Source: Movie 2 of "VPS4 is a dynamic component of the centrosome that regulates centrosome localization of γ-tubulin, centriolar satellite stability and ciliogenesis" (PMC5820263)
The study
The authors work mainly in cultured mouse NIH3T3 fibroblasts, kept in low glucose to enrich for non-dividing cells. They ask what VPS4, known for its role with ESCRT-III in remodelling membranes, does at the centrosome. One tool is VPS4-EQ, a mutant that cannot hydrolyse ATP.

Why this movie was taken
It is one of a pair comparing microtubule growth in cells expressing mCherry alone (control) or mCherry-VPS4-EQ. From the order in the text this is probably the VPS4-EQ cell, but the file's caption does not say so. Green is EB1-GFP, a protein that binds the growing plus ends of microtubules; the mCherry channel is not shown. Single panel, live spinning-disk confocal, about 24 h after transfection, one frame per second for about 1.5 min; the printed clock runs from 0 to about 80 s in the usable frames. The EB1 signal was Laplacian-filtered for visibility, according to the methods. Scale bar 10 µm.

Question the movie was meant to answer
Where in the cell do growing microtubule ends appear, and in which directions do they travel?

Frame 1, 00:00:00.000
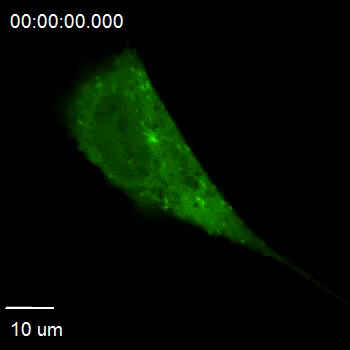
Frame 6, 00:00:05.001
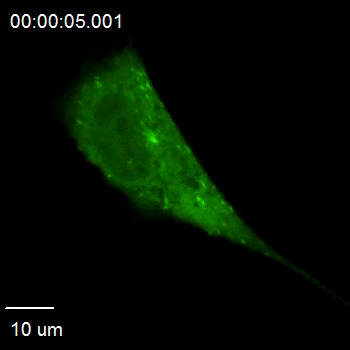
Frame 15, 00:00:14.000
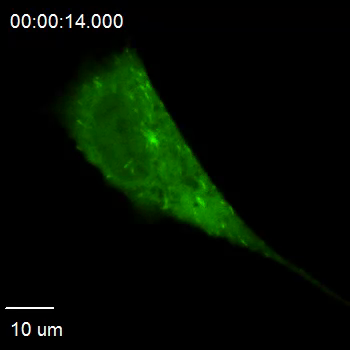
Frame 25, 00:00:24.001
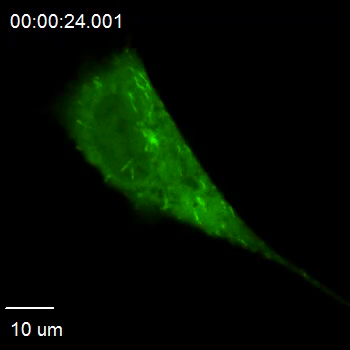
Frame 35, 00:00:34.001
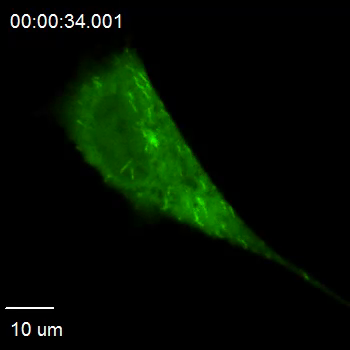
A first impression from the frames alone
A second persistent EB1 hub at the tail base, with several tailward tracks starting beside it. Seen: a compact EB1 patch next to a dark compartment is already bright in frame 1, before the display could accumulate anything. From about 14 s several near-parallel streaks appear on its tailward side. The first fills in over about five seconds, a second follows around 28-46 s, and shorter ones appear between them by 60-80 s, together forming a small fan. More tailward growth is recorded beside this patch than beside the presumed centrosome. Inference: it could be a non-centrosomal organising or anchoring site, such as Golgi, endosome cluster or minus-end-binding proteins. It could also be a bottleneck where microtubules from elsewhere bundle as the cell narrows, or where they enter the optical section. If this is the VPS4-EQ cell, an aberrant endosomal compartment is a speculative candidate.

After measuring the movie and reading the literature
Few microtubule tracks beside a bright tail-base patch
In one cell, three or four slow microtubule tracks appear beside a bright spot at the base of the tail, but the accumulating display cannot show that the spot lasts or starts them, and the control cell has a similar bright spot with nearly as many tracks.

What the file cannot show comes first. It behaves as a running maximum: a spot bright in frame 1 stays bright for ever, and a growing tip is invisible wherever it crosses something brighter. So whether the tail-base patch lasts, or gives birth to microtubules, cannot be read from it. There are no organelle markers and one cell per condition.

What is seen: in one VPS4-EQ cell (identified from Figure 5a) a bright EB1 patch sits at the tail base in frame 1, second in prominence to the presumed centrosome. Three streaks then grow tailward at 0.07-0.08 µm/s. Over six tracker settings, 3-5 tracks start within 2.5 µm and 3-4 of them move away, a high local density in most settings (percentile 0.89-1.00) that weakens at 4.2 µm.

What speaks against a hub: the centrosome of the same cell has 2-5 starts, and at the lowest threshold it equals or exceeds the patch, so 'more than the centrosome' is not robust. At that threshold some tracks also approach the patch, and one of the four main tracks runs with the drift of the cell. Two of the three streaks are parallel, and a neighbour grows without the patch. A real hub is recognisable by the same method: the control centrosome has 8-10 starts within 2.5 µm.

What speaks for a hub: outward movement dominates, and I never saw a comet cross the patch. Masking can explain that, because the patch is as bright as the streaks, but that is inference.

The control decides how much to make of it. The mCherry cell has a non-centrosomal spot, brighter than its centrosome, with parallel streaks and 3-4 starts, none inward. So the arrangement is not specific to VPS4-EQ in the two cells available. Speeds are alike and match growth at fibroblast margins, 0.09 ± 0.03 µm/s.

'Persistent' is not supported. The cell shifted about 1.1 µm; the centrosome left a trail, the patch did not. It stood still or faded.

The simplest cause, inferred at about 65%, is ordinary slow growth of aligned microtubules into a narrowing tail, with an early bright comet or bundle held by the display. A Golgi-like or anchoring site (about 25%) would be a known kind of behaviour. An endosomal organiser is speculative (about 3%). The source shows these streaks in Figure 5a and draws scattered microtubules in Figure 8b but describes no patch. Raw frames with Golgi, γ-tubulin and mCherry channels would settle it.

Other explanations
1. Local non-centrosomal nucleation or anchoring (Golgi, minus-end proteins), about 25%. For: 3-4 outward starts, density percentile 0.89-1.00; centrosomal radial growth reported weak in most VPS4-EQ cells. Against: parallel geometry, starts up to 2.3 µm away, control spot similar. No marker in the movie.
2. VPS4-EQ endosomal compartment as organiser, about 3%. For: VPS4-EQ labels MVBs, shown as scattered bright puncta, and a dark compartment abuts the patch. Against: control spot arises without VPS4-EQ; mCherry not shown.
3. Streaks entering the focal plane at the tail base, about 5%. No test is possible in a single plane.
4. Drift smear of stationary spots, about 2% for the fan as a whole. For: real drift of about 1.1 µm smears the centrosome and one of four tracks runs with the drift. Against: s1-s3 move tailward at 0.07-0.08 µm/s, about five times the drift rate of about 0.014 µm/s (inference).

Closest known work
Nearest: PMC5820263 (opened, source): same cell, displayed in Fig. 5a, scattered non-centrosomal microtubules drawn in Fig. 8b. What differs: it does not mention or measure a tail-base patch.
PMC4962100 (opened at passages): EB1-GFP in fibroblasts, 0.28 µm/s inside and 0.09 ± 0.03 µm/s at the margin; same marker and speed; no patch, no VPS4.
PMC4639703 (opened, review): Golgi-derived arrays; releasing centrosomal nucleation machinery by Cep192 depletion raises Golgi nucleation; same idea as rival 1.
PMC9782006 (opened at passages): EB3 comets assigned to centrosome or Golgi with markers; the missing test.
PMC9879976 (opened at passages): Golgi nucleation in RPE1.
PMC7375809 (title and abstract only): RAB-11 endosomes at a worm dendritic MTOC.
PMC2705290 (tried, not in the open collection).
Left as new: only a description of one bright patch in one cell.

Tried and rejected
Single-increment arrival map: too few pixels, replaced by a 60%-rise map and kymographs. Map-component speeds: many merge crossing tracks. Streak-pixel density: not discriminating, centrosome smeared by drift. One drift vector for the control: poor fit, error 1.18 px. Drift-trail test of persistence: works on the centrosome, ambiguous for the patch. Tracker robustness over six settings: the ranking of patch over centrosome and the 'none inward' result do not survive the lowest threshold. My first draft said the control spot's starts were not patterned as a fan; I did not measure that and withdraw it. Literature searches on VPS4 with endosomal or interphase microtubule organisation gave only the source as a direct match.

